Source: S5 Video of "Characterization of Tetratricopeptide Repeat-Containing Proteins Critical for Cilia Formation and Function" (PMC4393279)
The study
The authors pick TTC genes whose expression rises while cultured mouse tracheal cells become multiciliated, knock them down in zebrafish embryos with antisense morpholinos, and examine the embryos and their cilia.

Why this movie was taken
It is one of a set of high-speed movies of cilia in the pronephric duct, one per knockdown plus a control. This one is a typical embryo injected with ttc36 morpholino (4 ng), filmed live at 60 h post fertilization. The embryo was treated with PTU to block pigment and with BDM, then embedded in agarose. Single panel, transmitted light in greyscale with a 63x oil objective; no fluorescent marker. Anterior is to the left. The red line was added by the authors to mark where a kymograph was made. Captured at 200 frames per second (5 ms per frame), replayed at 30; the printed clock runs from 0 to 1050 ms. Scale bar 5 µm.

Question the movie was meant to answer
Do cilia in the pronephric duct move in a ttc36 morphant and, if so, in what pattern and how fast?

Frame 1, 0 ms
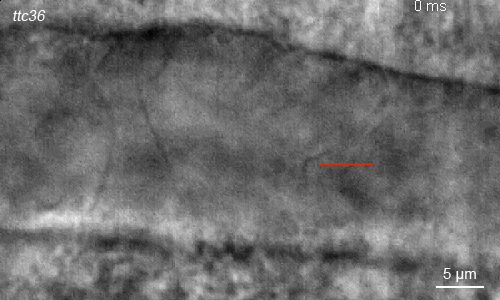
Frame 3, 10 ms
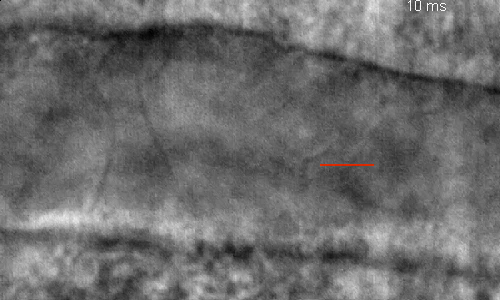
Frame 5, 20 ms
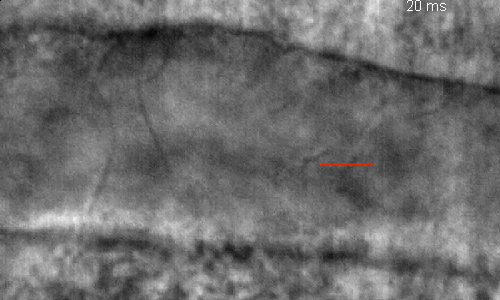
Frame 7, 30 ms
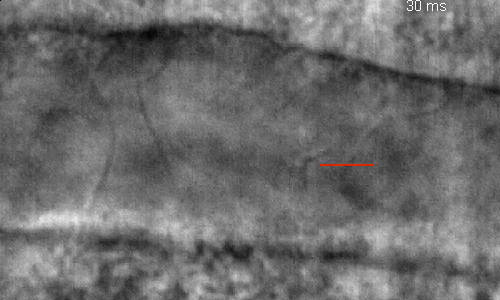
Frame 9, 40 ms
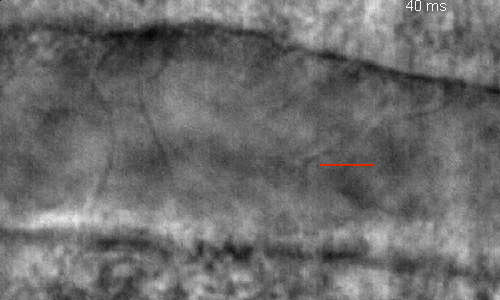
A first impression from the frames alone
The tuft under the authors' line may be an out-of-focus ciliary bundle moving irregularly, not debris. Seen: the close-ups show a dark, tapered structure that stays put at its tailward, wall-side end while its headward end changes shape. The headward end reaches almost to the line around 235-300 and 385 ms, sits lower around 420-570 ms, is diffuse near 870 ms and forms a compact dark knob by 1020-1050 ms. Some changes occur between sampled frames only 10-30 ms apart. Inference: a fixed base with a moving free end fits a bundle of cilia from a multiciliated cell better than free debris. The authors also placed their kymograph line next to it. If so, the notes, which call this material passively displaced, may have missed the main phenotype: weak, aperiodic bundle motion near a regularly beating cilium. Mucus or debris stuck to the wall, or focus fluctuation, remain alternatives.

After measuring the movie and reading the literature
Moving tuft tip is probably a jiggling granule
In one filmed embryo, the dark tuft in the kidney duct stays still and only a separate dark speck about a micron wide wanders beside it, at a rate that thermal jostling could explain, although what the speck is and what moves it were not tested.

The question was whether the dark tuft under the authors' line is a bundle of cilia moving irregularly, a phenotype the authors overlooked. The material is one tuft in one embryo for one second, unlabelled. What the moving part is, and what drives it, could not be tested; my still-particle control also failed.

Something does move. Slow fluctuations at the tip are about eleven times those of static wall and survive drift correction. The reader's timing is broadly right: the spot rides high at about 200-500 ms, then sits lower and is diffuse, and is compact at 1020-1050 ms.

The anatomy is different. A bundle hinged at its base should move progressively more towards its tip. Here motion is at background from about 2 um behind the tip, and the body moves 12 nm. All the change belongs to one dark spot about a micron wide. At about 375-400 ms it steps off the body, and a bright gap separates them over frames 84-105. When it returns, the tuft seems to have a knob again.

The track resembles diffusion: mean squared displacement rises almost linearly from 20 to 320 ms, 40-ms steps are uncorrelated, and D is about 0.8 um2/s within a factor of two. In water that fits a particle near 0.7 um, an inference. One of five other movies, ttc39c, contains free-looking dark granules with overlapping D, median 0.40. One embryo per condition says nothing about genotype. No 26 Hz component links the spot to the beating cilium.

Several measurements go against free diffusion. The spot's vertical position correlates with the nearby strand (r 0.67). Its steps are larger along y than x. Its short-lag displacement exceeds all four matching simulations, through noise or faster motion. Its difference image is sometimes elongated. Tethering to that cilium, or the cilium's own end-on tip, therefore keeps about 18%.

The authors' line crosses that separate strand, which quivers by 147 nm with displacement that mostly levels off within 40 ms, as an anchored filament would. Fig 4E plots a nearly flat trace there, and the text reports many paralysed ttc36 cilia. The line's placement is thus explained by the strand.

Verdict: motion real but misassigned; a passive granule is probable (70%), not shown; the bending-bundle reading is not supported; nothing here adds a ciliary phenotype beyond the reported paralysis. A longer recording with a tubulin or membrane label would decide.

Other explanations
(a) First reader's reading, a ciliary bundle bending about a wall-side base, about 8%. For: oblique shape, aperiodic motion, ciliary tufts in the ttc39c movie. Against: motion does not grade along the axis but is at background from about 2 um behind the tip; spot separates by a gap; body 12 nm. A few loose cilia at the edge of a still bundle are not excluded. (b) Granule tethered to the authors' nearly still cilium, or that cilium's own curled or end-on tip, about 18%. For: r 0.67; strand runs towards the spot in difference images at about 250-500 ms. Against: strand MSD mostly levels by 40 ms while the spot's grows to 320 ms; 40-ms increments correlate weakly (0.30 with y, -0.15 with x). (c) Focus or drift, about 1%: body and wall do not change. (d) Flow from the 26 Hz cilium, about 2%: no 26 Hz power, little net drift; steady slow flow not measured.

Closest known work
Nearest opened: PMC4393279 (passages and Figs 3, 4): same embryo type and movie, paralysed and slow cilia; what is left over is only the single wandering spot beside a still tuft. PMC3641089 (opened, passages): dyx1c1 TPR-protein morphant, short pronephric cilia, lost dynein arms; no granule motion in the passages. PMC8393663 (opened, passages): immotile 9+2 cilia in the olfactory pit; different organ. PMC3555896 (not opened, abstract opening only): immotile cilia and precursor particles in the ear lumen; analogous only. PMC2453220 (lead, unavailable). Thermal motion of a micron-scale particle is established physics; no opened paper shows it in a ttc36 pronephric duct.

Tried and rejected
Red-line and tuft kymographs and region spectra: no beat peak at the tip. Minimum tracker jumped between features on faint lines; its 'strand above', 'strand 142', 'long cilium' and 'tuft edge' values are discarded. Edge tracker at y=185 lost the spot after about 540 ms; replaced by 2-D tracking. Simulated still particle failed (a percentile background cannot see a static spot). 26 Hz entrainment negative, with the beating cilium as positive control. The a check detector misses pale cilia and flags bundles; its counts are indicative only. The long cilium at x about 110 shifts 4 px (0.4 um) at about 700-890 ms; not pursued. Literature searches found nothing on this motion.

